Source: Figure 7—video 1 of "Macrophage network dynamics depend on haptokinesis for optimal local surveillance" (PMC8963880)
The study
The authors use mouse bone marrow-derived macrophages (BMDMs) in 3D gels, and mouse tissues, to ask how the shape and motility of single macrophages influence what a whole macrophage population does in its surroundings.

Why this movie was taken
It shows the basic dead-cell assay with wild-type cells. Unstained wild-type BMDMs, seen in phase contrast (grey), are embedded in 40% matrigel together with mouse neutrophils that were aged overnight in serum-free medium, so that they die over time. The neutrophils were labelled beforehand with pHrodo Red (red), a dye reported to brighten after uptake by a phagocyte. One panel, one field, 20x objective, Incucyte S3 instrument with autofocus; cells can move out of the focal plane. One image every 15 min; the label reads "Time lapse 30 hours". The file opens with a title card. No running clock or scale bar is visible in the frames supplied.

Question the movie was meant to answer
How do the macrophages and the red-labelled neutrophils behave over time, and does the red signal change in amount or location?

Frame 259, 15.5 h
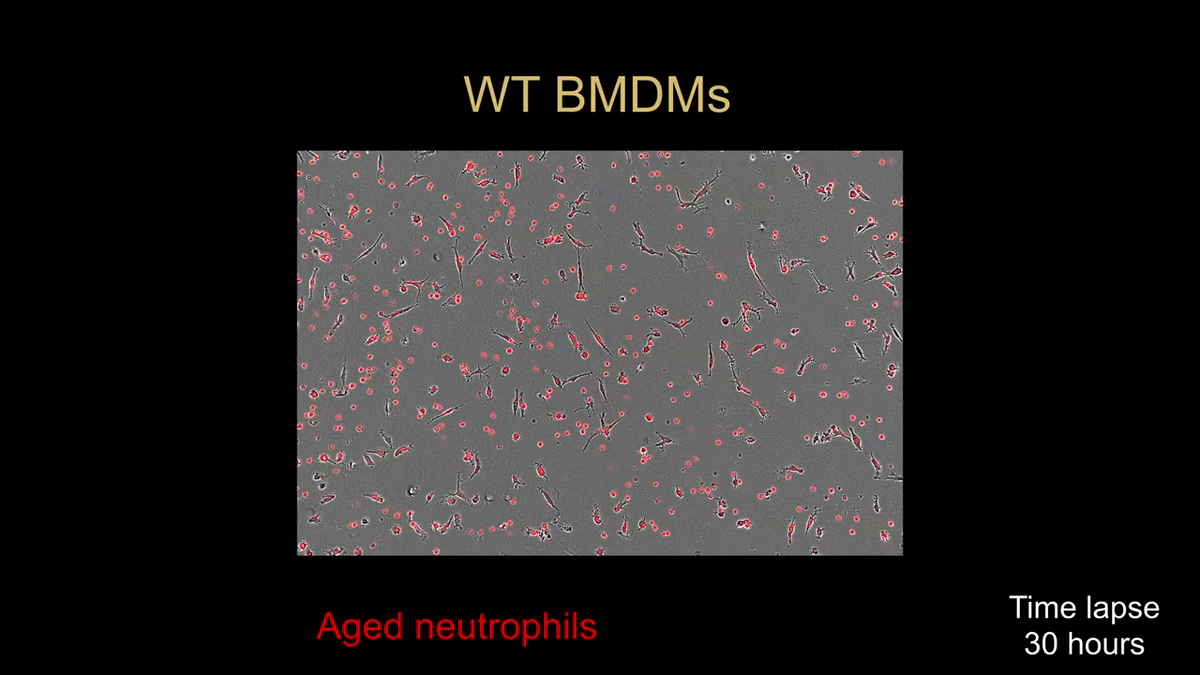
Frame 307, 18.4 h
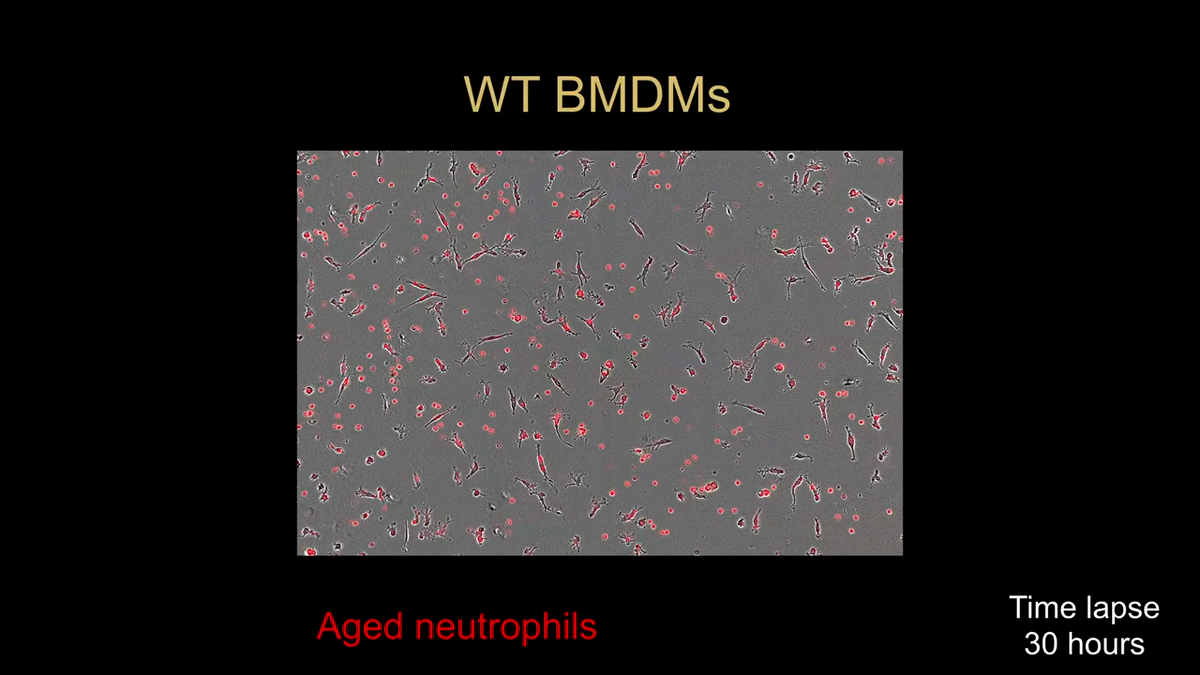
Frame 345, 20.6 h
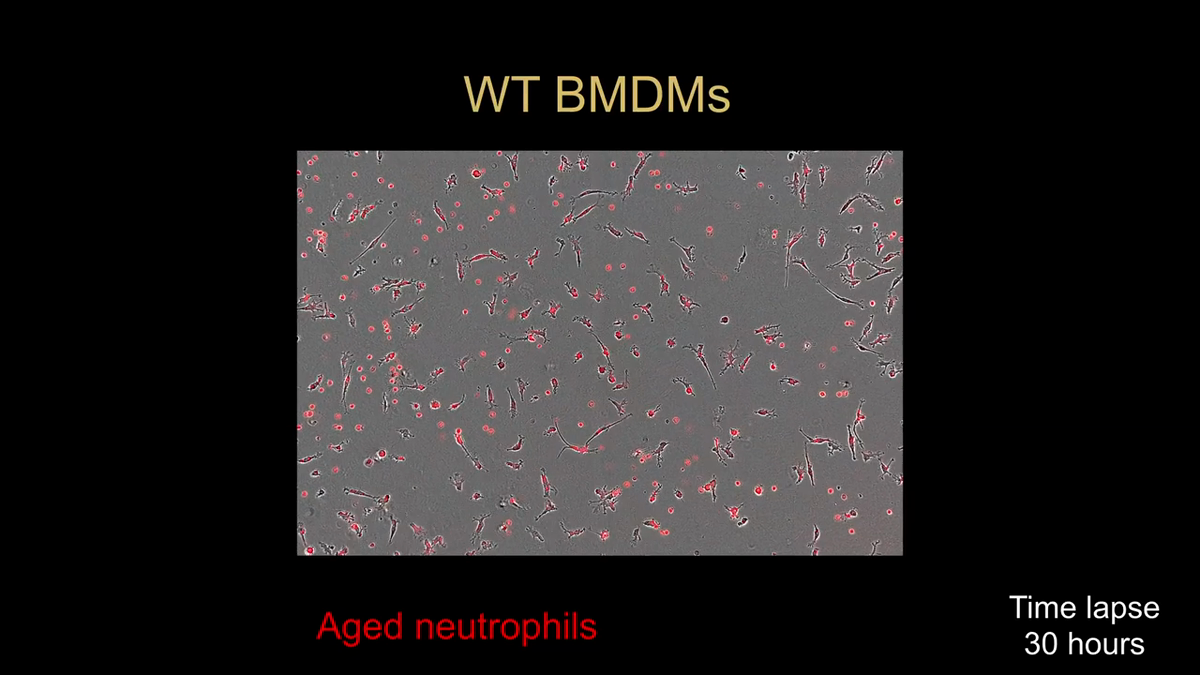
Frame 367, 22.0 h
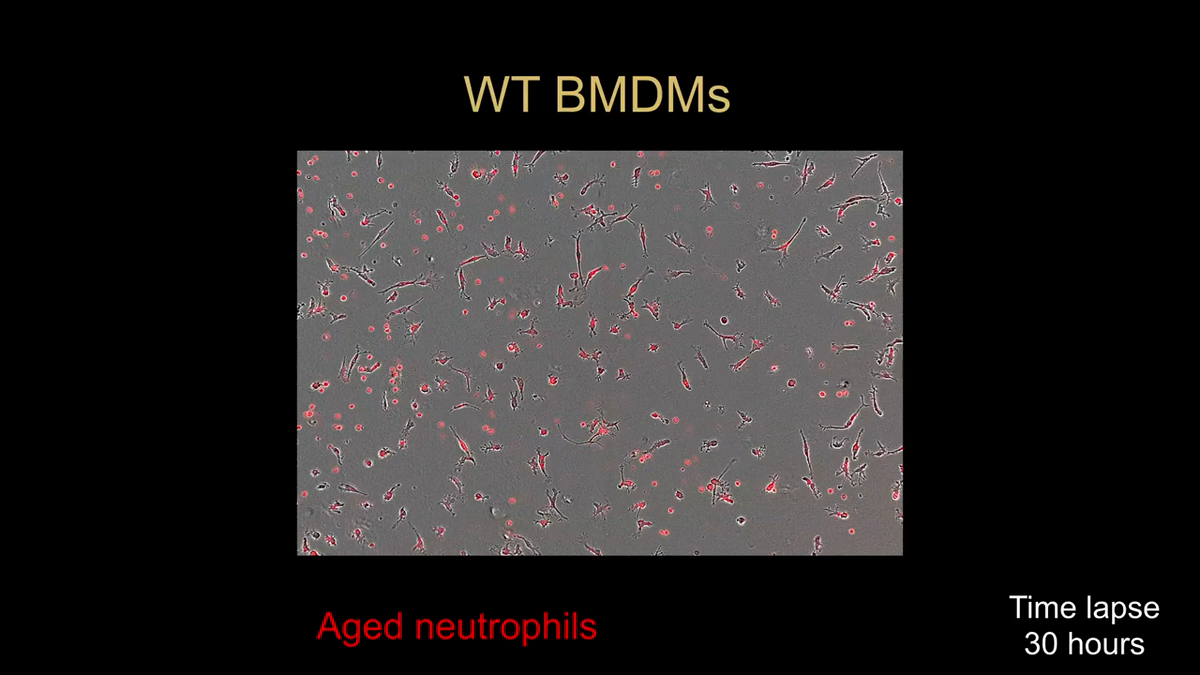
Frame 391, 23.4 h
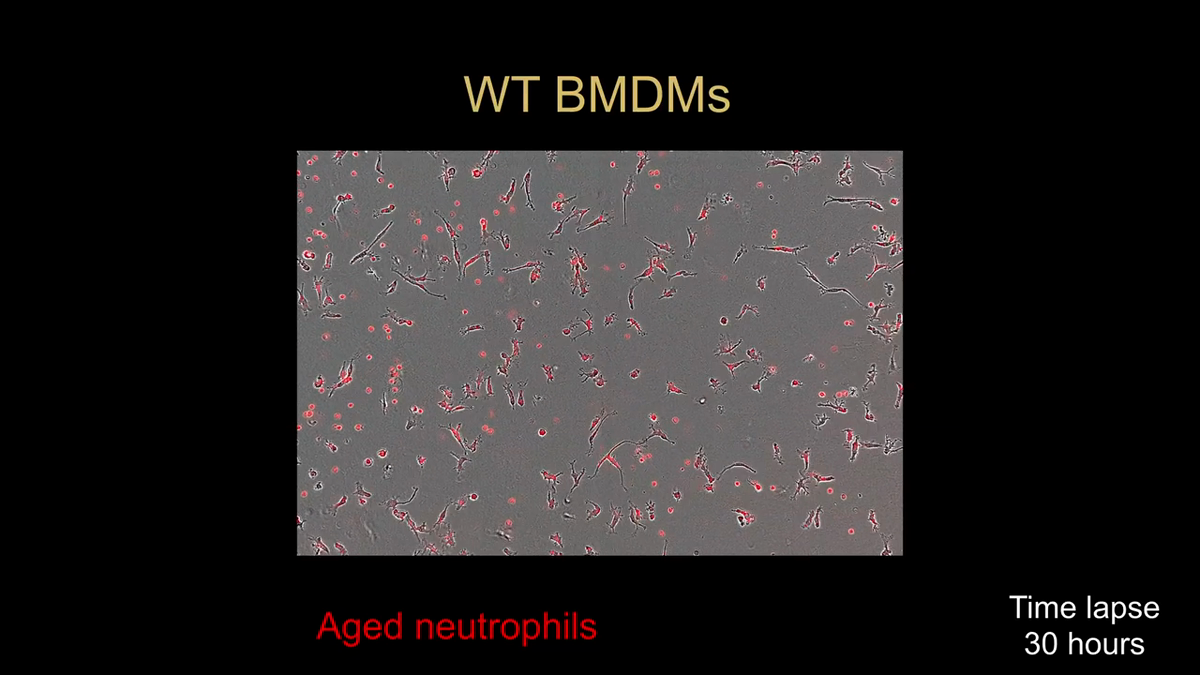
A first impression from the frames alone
A corpse loses its bright signal at the tip of a process, several neutrophil widths from the macrophage body. The tip touches a corpse for about half an hour, after which the bright signal collapses to a faint residue instead of a whole corpse moving into the body. Possible explanations are piecemeal uptake (nibbling), rupture by pulling, or engulfment at the tip with rapid transport along the process. Remote handling would let an anchored macrophage clear a larger volume without crawling. One event at 15 min sampling cannot choose between these.

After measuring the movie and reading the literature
Macrophage tip takes a corpse, leaving faint glow
A macrophage touched a dead neutrophil with the tip of a long arm and, between two images 15 minutes apart, the dead cell's visible body and half of its red glow disappeared while a faint red spot stayed for hours; 5 of 65 sudden corpse losses in this movie left such a spot, so it looks like ordinary pick-up plus something left behind or lying out of focus.

The uptake itself was not demonstrated: no red cargo is resolved in the process, and the macrophage's red signal falls slightly instead of rising. What follows is limited by that.

A dead neutrophil lies in the lower field, two to three of its own widths ahead of a macrophage already full of red material. The macrophage's leading process touches it for about three images (frames 337-343), and at the next image the corpse's phase ring is gone. Its red signal, flat for hours at about 2,700-3,300 units, drops to about 1,600 in that one 15-min interval and fades to about 440 by the end. Neighbours do not step then, few pixels are saturated and drift is small. The first reader's observation is real, except that about half the signal remains at first.

A tip pick-up of the corpse body is ordinary. The authors' close-ups show corpses held at process ends, with one red corpse in the body in a following image, and microglia form phagosomes at branch tips and transport them. I put this at about 70%.

The spot left behind is the less ordinary part. Under a strict rule (centred, ringless, steady, 30-70% of the earlier signal), 5 of 65 abrupt, contact-associated losses in this movie leave one, against 20 of 26,000 random sites. Chance overlap with an unrelated deeper corpse is therefore very unlikely, although the rule was set after cases had been seen. These five corpses were no brighter beforehand than 38 cleanly removed ones (p=0.31), which argues against two stacked corpses. The dye is an amine-reactive ester, and dying cells can leave bound footprints, even in basement-membrane gel.

Several results go the other way. The looser list of ten residues included four that the gallery shows to be persistent corpses or a doublet, so my earlier rate was too high. Residue sites in that list were slightly wider before capture (p=0.03), and one halo in Video 3 was partly visible beforehand. Attached vertical pairs are not modelled by random sites and remain possible. Nibbling or rupture has no specific support: one step, no fragments, no phase remnant.

Video 3's wild-type panel shows 2 convincing cases by eye among 15 losses; its Itgb1-/- panel shows no isolated case in 14. Figure 7 and its three supplements show tip capture but no reported residue.

I favour same-corpse material (50%) over a stacked corpse (25%). A z-stack at one-minute intervals with a second, non-pH-sensitive label would decide.

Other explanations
1. A second corpse stuck above or below (about 25%). For: one autofocus plane in a 3D gel; ringless red discs occur (e.g. (610,465)); sites slightly wider before capture (p=0.03); one video 3 halo already visible at r 7-8 px before capture; in-plane doublets exist (e.g. (666,532)). Against: chance rate 0.08% and no excess brightness. A vertical doublet is not excluded.
2. Corpse displaced out of focus (about 10%). For: ring lost, residue later widens. Against: width unchanged at 346 (2.5 px), wide-aperture signal falls 41-50%, no lateral pull beyond drift.
3. Active nibbling or rupture (about 15%). For: about half the signal remains. Against: single step, no fragments, no phase remnant. At 15-min sampling it cannot be separated from passive shedding.
4. Bleaching, saturation, drift or splice: rejected.

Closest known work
Nearest: PMC9674339 (opened). Zebrafish microglia form phagosomes at tips of branches about 20 um long and carry them to the body. Same: remote tip engulfment. Differs: membrane label, 15-30 s sampling, in vivo; no dye residue in passages read.
PMC7262594 (opened). Drosophila macrophages use filopods (over 20 um) to draw small corpse pieces to the body. Same: remote piecemeal handling. Differs: most evident in Arp2/3-pathway mutants or under constraint.
PMC12528690 (opened). Apoptotic cells leave a substrate-bound "footprint of death", also in a 3D basement-membrane gel; BMDMs engulf vesicles from it. Same: corpse material stays at the site. Differs: formed by retraction of adherent dying cells, not by removal of a neutrophil.
PMC8963880 (source, opened): tip capture in this assay.
PMC7956485, PMC8850298, PMC7612538: seen in search output only, not opened.
Left as new: only the count of residues at neutrophil capture sites (5 of 65 here), with cause untested.

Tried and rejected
Defocus alone, drift, saturation and splice. Cargo tracking and macrophage red budget: both failed to show transfer. Weak phase contrast as a predictor of residue: not significant (8/16 vs 14/49, p=0.14; Spearman p=0.43). Loose loss detectors mixed fading, doublets and passing cells. My earlier "10 of 65, about one in seven" is withdrawn: the gallery shows four are not residues (persistent corpses at (352,278), (574,266), (581,295); doublet at (666,532)), and the strict rule gives 5 of 65. One further case looks convincing by eye, (609,268), but fails the strict rule. Looser pre-brightness comparison over the 10 was p=0.17 (higher median, 2,763), inflated by clusters. Tip versus body captures were not scored.

